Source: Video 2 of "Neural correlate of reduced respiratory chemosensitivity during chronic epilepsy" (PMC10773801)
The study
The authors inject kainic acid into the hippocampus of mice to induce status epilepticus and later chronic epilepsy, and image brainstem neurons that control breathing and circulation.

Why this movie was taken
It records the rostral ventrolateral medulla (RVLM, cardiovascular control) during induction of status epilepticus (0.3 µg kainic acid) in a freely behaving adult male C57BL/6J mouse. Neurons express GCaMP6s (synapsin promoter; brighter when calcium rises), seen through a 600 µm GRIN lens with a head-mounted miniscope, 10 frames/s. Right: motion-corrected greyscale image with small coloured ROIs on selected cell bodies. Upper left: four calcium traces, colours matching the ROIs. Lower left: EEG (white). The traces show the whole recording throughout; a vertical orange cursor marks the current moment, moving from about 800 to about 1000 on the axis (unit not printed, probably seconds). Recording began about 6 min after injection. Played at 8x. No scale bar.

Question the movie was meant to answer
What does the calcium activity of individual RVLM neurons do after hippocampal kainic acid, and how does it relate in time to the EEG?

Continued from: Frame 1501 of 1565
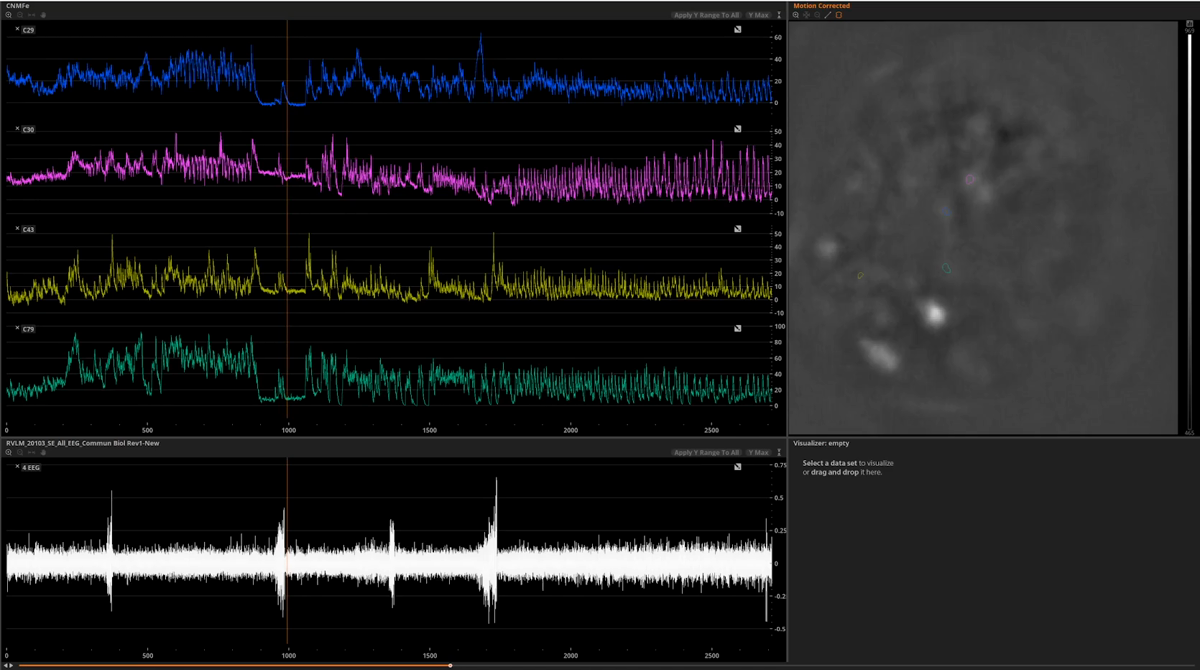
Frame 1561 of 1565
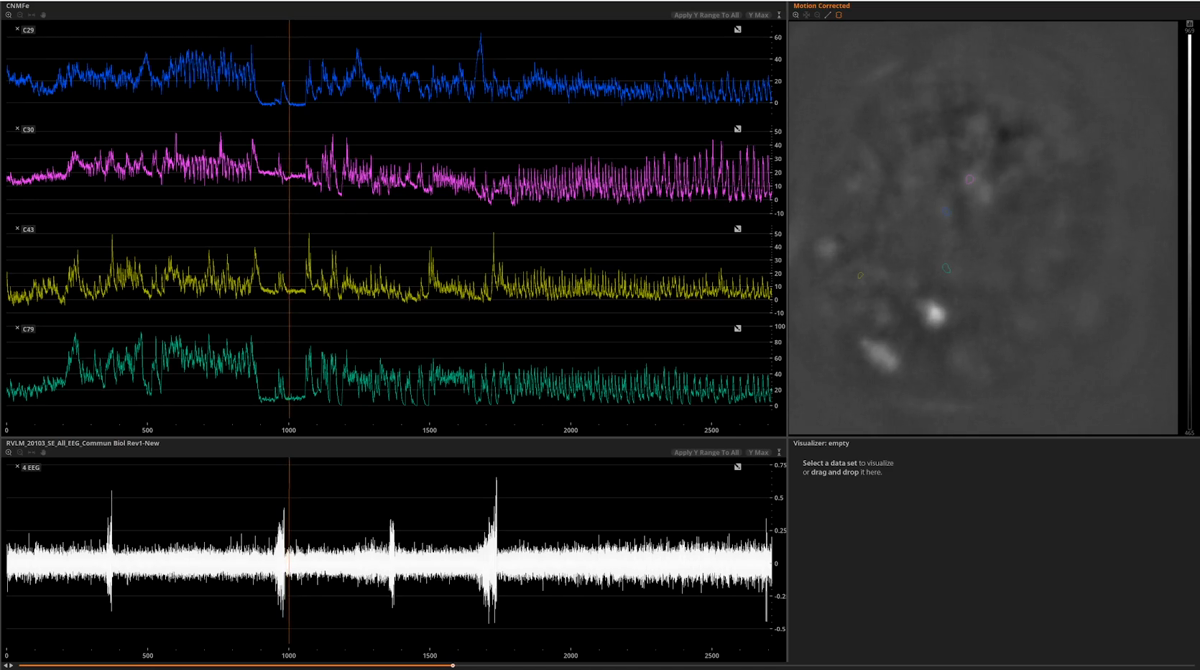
The traced medullary neurons remain in their quiet state after the seizure. Over about 7 s of recording C30, C43 and C79 are flat, C29 loses the last of its rebound, and the EEG is back at low amplitude. Brief recruitment during the discharge therefore did not restart sustained firing, probably because excitatory drive is still missing or inhibition persists. The tissue is still again and the dark vessels keep their low contrast, as before the seizure.

The cell above C43 dims, and the elongated neuron's neighbour starts to lose a little brightness, which fits calcium slowly returning toward baseline after the discharge. The neighbour nevertheless remains much brighter than before the seizure, so the quiet does not apply equally to every neuron. The elongated neuron stays visible with little change.

The full traces show activity resuming near 1060 without a large EEG burst. They show no comparable prolonged silence of all four cells before the discharges near 370 and 1370. Medullary quiet is thus neither required for a discharge nor ended by one, and probably reflects partly separate brainstem state changes.

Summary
RVLM neurons set sympathetic outflow and blood pressure, under excitatory forebrain and brainstem drive and baroreflex inhibition. Kainic acid makes hippocampal circuits fire synchronously, and that activity can probably reach the medulla through several relays.

From about 800 to 866 (axis units, probably seconds), the neurons fluctuated actively while the EEG stayed at low amplitude. The traced cells rose and fell over roughly 14 s, C29 (the top trace) mostly with C30 and C43 partly with C79. The apparent opposition between the elongated neuron and other cells came mainly from repeated tissue displacements, 10–18 s apart. After a last joint surge near 866, C29 and C79 fell, while C30, C43 and the elongated neuron's neighbour peaked in turn before declining. From about 900 all four traces were nearly flat, tissue contrast was lower across the field, and the displacements had stopped. An EEG discharge built from about 951 and ended near 986. It brought brief field-wide surges near 951, 962, 970 and 977, after which the traces returned to quiet through the movie's end near 1000. The full traces show activity resuming near 1060. Withdrawn excitation or active inhibition could explain the quiet.

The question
The movie answers the question partly. Medullary neurons are active between discharges (frames 1–549), then the traced cells quieten, starting about 85 s and finishing about 50 s before an EEG burst (frames 549–1121). The burst recruits the field within about 4 s of EEG onset: C30, C43 and C79 spike together near 962, C79 and C43 again near 978, and C29 responds clearly only then (frames 1121–1501). Quiet then returns (frame 1561). Ictal recruitment is thus clear but brief, while the larger changes in activity occur without large EEG discharges.

The played section contains one discharge. The full traces show no comparable silence of all four cells before those near 370 and 1370, or before the one ending near 1740, when C30, C43 and C79 dipped but C29 rose. The silence therefore cannot be called a reliable precursor or cause. A similar quiet stretch, broken briefly by a discharge, appears in one of the four traces of the companion RTN recording (Supplementary Movie 1). Without a pre-injection baseline or vehicle control here, attribution to kainic acid remains open.

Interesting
First, two unlabelled neurons change on their own schedule. The elongated neuron's neighbour brightens from about 930, and the round cell above C43 from about 942, both before the EEG change, and both remain brighter than before it. Either could be an inhibitory neuron restraining others. The brightening is fairly certain, since the tissue was still; the role is a guess. Cell-type-specific GCaMP with a calcium-independent reference fluorophore would test this.

Second, the quiet arrives in sequence and together with loss of tissue movement. This could reflect baroreflex inhibition, a behavioural arrest or spreading depolarization. In rats, hippocampal kainic acid lowers baroreflex-mediated sympathetic vasomotor tone (PMC3307740). I am confident of the order but not the mechanism. Simultaneous video, blood pressure, respiration and local DC-potential recordings would separate these.

Third, beyond the played section, the traces develop slow, repeated oscillations, about 11 s in C30, C43 and C79 before 2200 and about 24 s in all four after 2300, strongest in C30 and C79, without matching EEG discharges. Slow autonomic or respiratory cycling, or periodic movement, could produce them. The oscillation is clear; its source is uncertain, especially since displacement recurred on a similar scale in the active phase here. Test its coherence with arterial pressure, breathing and accelerometer signals.

